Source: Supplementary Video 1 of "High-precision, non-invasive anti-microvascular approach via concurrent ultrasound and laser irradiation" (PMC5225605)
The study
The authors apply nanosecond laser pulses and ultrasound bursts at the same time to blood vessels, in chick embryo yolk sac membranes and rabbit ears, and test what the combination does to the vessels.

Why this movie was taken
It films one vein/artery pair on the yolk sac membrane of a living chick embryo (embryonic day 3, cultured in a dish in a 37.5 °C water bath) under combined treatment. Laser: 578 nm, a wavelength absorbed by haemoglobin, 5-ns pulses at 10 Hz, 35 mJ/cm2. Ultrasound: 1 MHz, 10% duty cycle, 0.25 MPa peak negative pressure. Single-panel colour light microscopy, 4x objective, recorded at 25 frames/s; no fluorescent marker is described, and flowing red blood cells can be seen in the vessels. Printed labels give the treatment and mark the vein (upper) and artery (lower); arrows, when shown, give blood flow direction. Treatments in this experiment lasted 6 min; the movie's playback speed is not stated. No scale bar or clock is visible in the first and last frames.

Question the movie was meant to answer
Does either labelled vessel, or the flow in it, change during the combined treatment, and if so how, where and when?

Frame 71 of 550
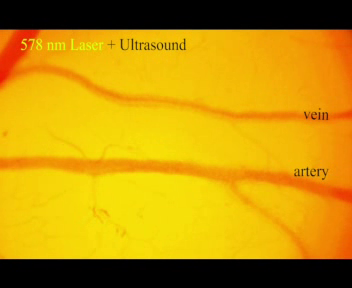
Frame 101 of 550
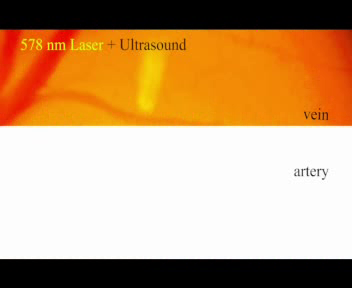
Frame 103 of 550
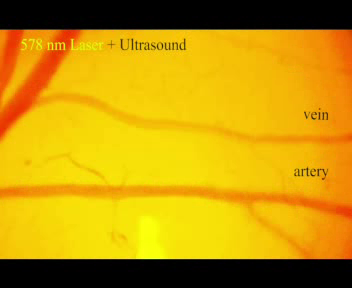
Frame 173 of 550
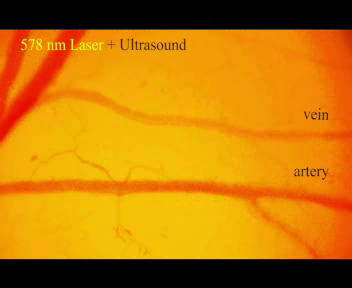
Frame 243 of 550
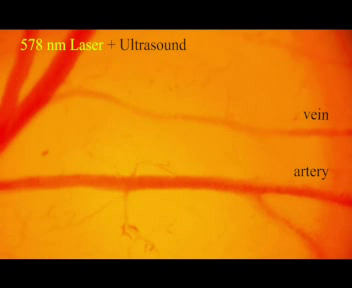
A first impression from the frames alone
The vein loses red cells while the artery gains them: capillaries may be holding back red cells but passing plasma. Seen: after frame 86 the vein is paler at unchanged width, while the artery beyond its twig grows steadily denser and the artery nearer the trunk hardly changes. Established: haematocrit can split unevenly in microvascular networks, and slowed capillaries can hold cells while plasma passes. Inference: the first venous response may be dilution caused upstream, in the capillary bed, with wall narrowing following as inflow falls. The two vessels would then show opposite sides of one event. The link is unproven because the capillary bed joining them is not identified, and the artery partly clears at the end without the vein refilling.

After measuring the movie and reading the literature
Vein pales first, artery crowds with blood later
In one filmed chick embryo treated with laser plus ultrasound, the vein turned paler before it narrowed and the artery called unchanged later darkened with slow-moving blood, but the timing does not show that one caused the other and no capillary bed was filmed.

Two tests speak first. The capillary idea needs a visible bed and a plasma marker; neither exists here. It also predicts that artery and vein change together, and they do not: after the vein's first step the mid vein stays almost flat from frame 86 to 212, while the artery beyond the twig rises by half or more.

The observation itself mostly holds, in one vein/artery pair. Between frames 67-84 and 86-110 vein density falls 37-41% in 3 of 3 segments with width within 0.4 px; narrowing starts at frame 213, in 2 of 3 segments. By the end mid-vein density is a quarter of its start. The distal artery goes from 0.43 to 0.97 and then 0.71. Two details fail. The artery near the trunk also rises about 28%. And the first vein step lies on a splice where a fixed spot loses 20% and the arteries dip, so some of the step may be imaging; about 27% remains after scaling by the spot.

Flow is partly readable. Flash spacing shows the opening is in real time. Vein contents move toward the trunk, and a dark slug followed by paler blood arises in view near the flash column, which may mean a local venous event. At the end artery contents creep outward in 6 of 6 windows. Earlier artery speed could not be measured, so slowing is inferred.

The second movie, 1 of 1 opened, shows an artery clot and a vein that pales 34-61% at 3 of 3 points with nearly unchanged width, while the trunk vein hardly changes. A vein can therefore pale beside a blocked artery, but there the cells are held in the artery.

My reading, 45%, is a sequence: the vein first carries less or thinner blood and narrows, and the artery crowds later as the circuit slows. Cause is untested. Arterial obstruction first gets 20%, the capillary sieve 10%; embryo-wide slowing, vein flattening and splice effects share the rest.

The paper plots widths (Fig. 3c; Supplementary Fig. 2) and clot counts (Supplementary Fig. 3). Figure 3b shows the paler vein and redder artery without comment, and the captions state no change in the artery of movie 1 and the vein of movie 2. Nearest opened work, photodynamic therapy of tumour vessels, reports clotting and venous reversal. Seven searches found no report of this pairing, a limited search. What is left as new is modest: width alone missed density changes in two vessels called unaffected, one per movie.

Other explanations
1. Arterial obstruction first, holding red cells upstream and starving the vein: about 20%. For: Video 2 shows an artery clot with a paler vein. Against: in this movie the artery is not denser than baseline when the vein first pales, and the vein stays flat while the artery rises 50-70%.
2. Capillaries sieve red cells but pass plasma (first reader): about 10%. For: paling at unchanged projected width. Against: same timing; no bed seen; in Video 2 the cells are held in the artery itself.
3. Embryo-wide slowing or haemoconcentration plus less vein inflow: about 10%. For: trunk, side artery and near-trunk artery darken. Against: distal artery rises far more, then partly clears.
4. Vein flattening in depth, equal projected width: about 8%; not excluded.
5. Splice, focus, exposure or vignette makes the first step: about 7% as the whole cause, but likely contributes (spot -20%). It cannot explain the later opposite trends.
The cause of the first step inside the best reading may be a direct effect on the treated vein (paper's view). A dark slug arises in view near the flash column, reg. x about 230, and frame 213 spares the upstream vein. The nominal 8-mm laser spot and 1.33-mm ultrasound focus prevent a clean inside/outside test.

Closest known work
PMC5225605 (opened): same movie; width loss of vein and artery clots are reported. Left as new: density changes in the two vessels captioned 'no change', and paling before narrowing in one pair.
PMC2858664 (opened passages), nearest other: photodynamic therapy of mouse tumour vessels; clots in feeding arteries cut supply and draining-vein flow reverses. Same: artery and vein disturbed together. Differs: tumour, photosensitiser, reversal, not pale forward-moving blood.
PMC10945333 (opened passages): microbubble ultrasound in chick chorioallantoic vessels; leak and flow reversal, no shutdown.
PMC12448061 (opened; words vein, clot, stasis gave no match): later laser-ultrasound work.
Abstracts only: PMC7571285 (uneven red-cell partition in artificial networks), PMC13334891 (capillary stalls), PMC2866318 (vitelline artery ligation in chick).

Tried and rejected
Registration first failed across the splice, redone in a check. Plain lag correlation found no flow; slanted correlation with shuffled null did. Video-2 vein value 0.515 (frames 60-78) had caught the printed label; replaced in a check. My first reading, arterial retention causing the first vein paling (50%), was lowered after the finer time bins in a check. Late upstream-vein width fits fail (12-15 px) and are not used. In Video 2 the artery nearer the trunk falls 0.31 -> 0.24, against simple backing-up of cells there.

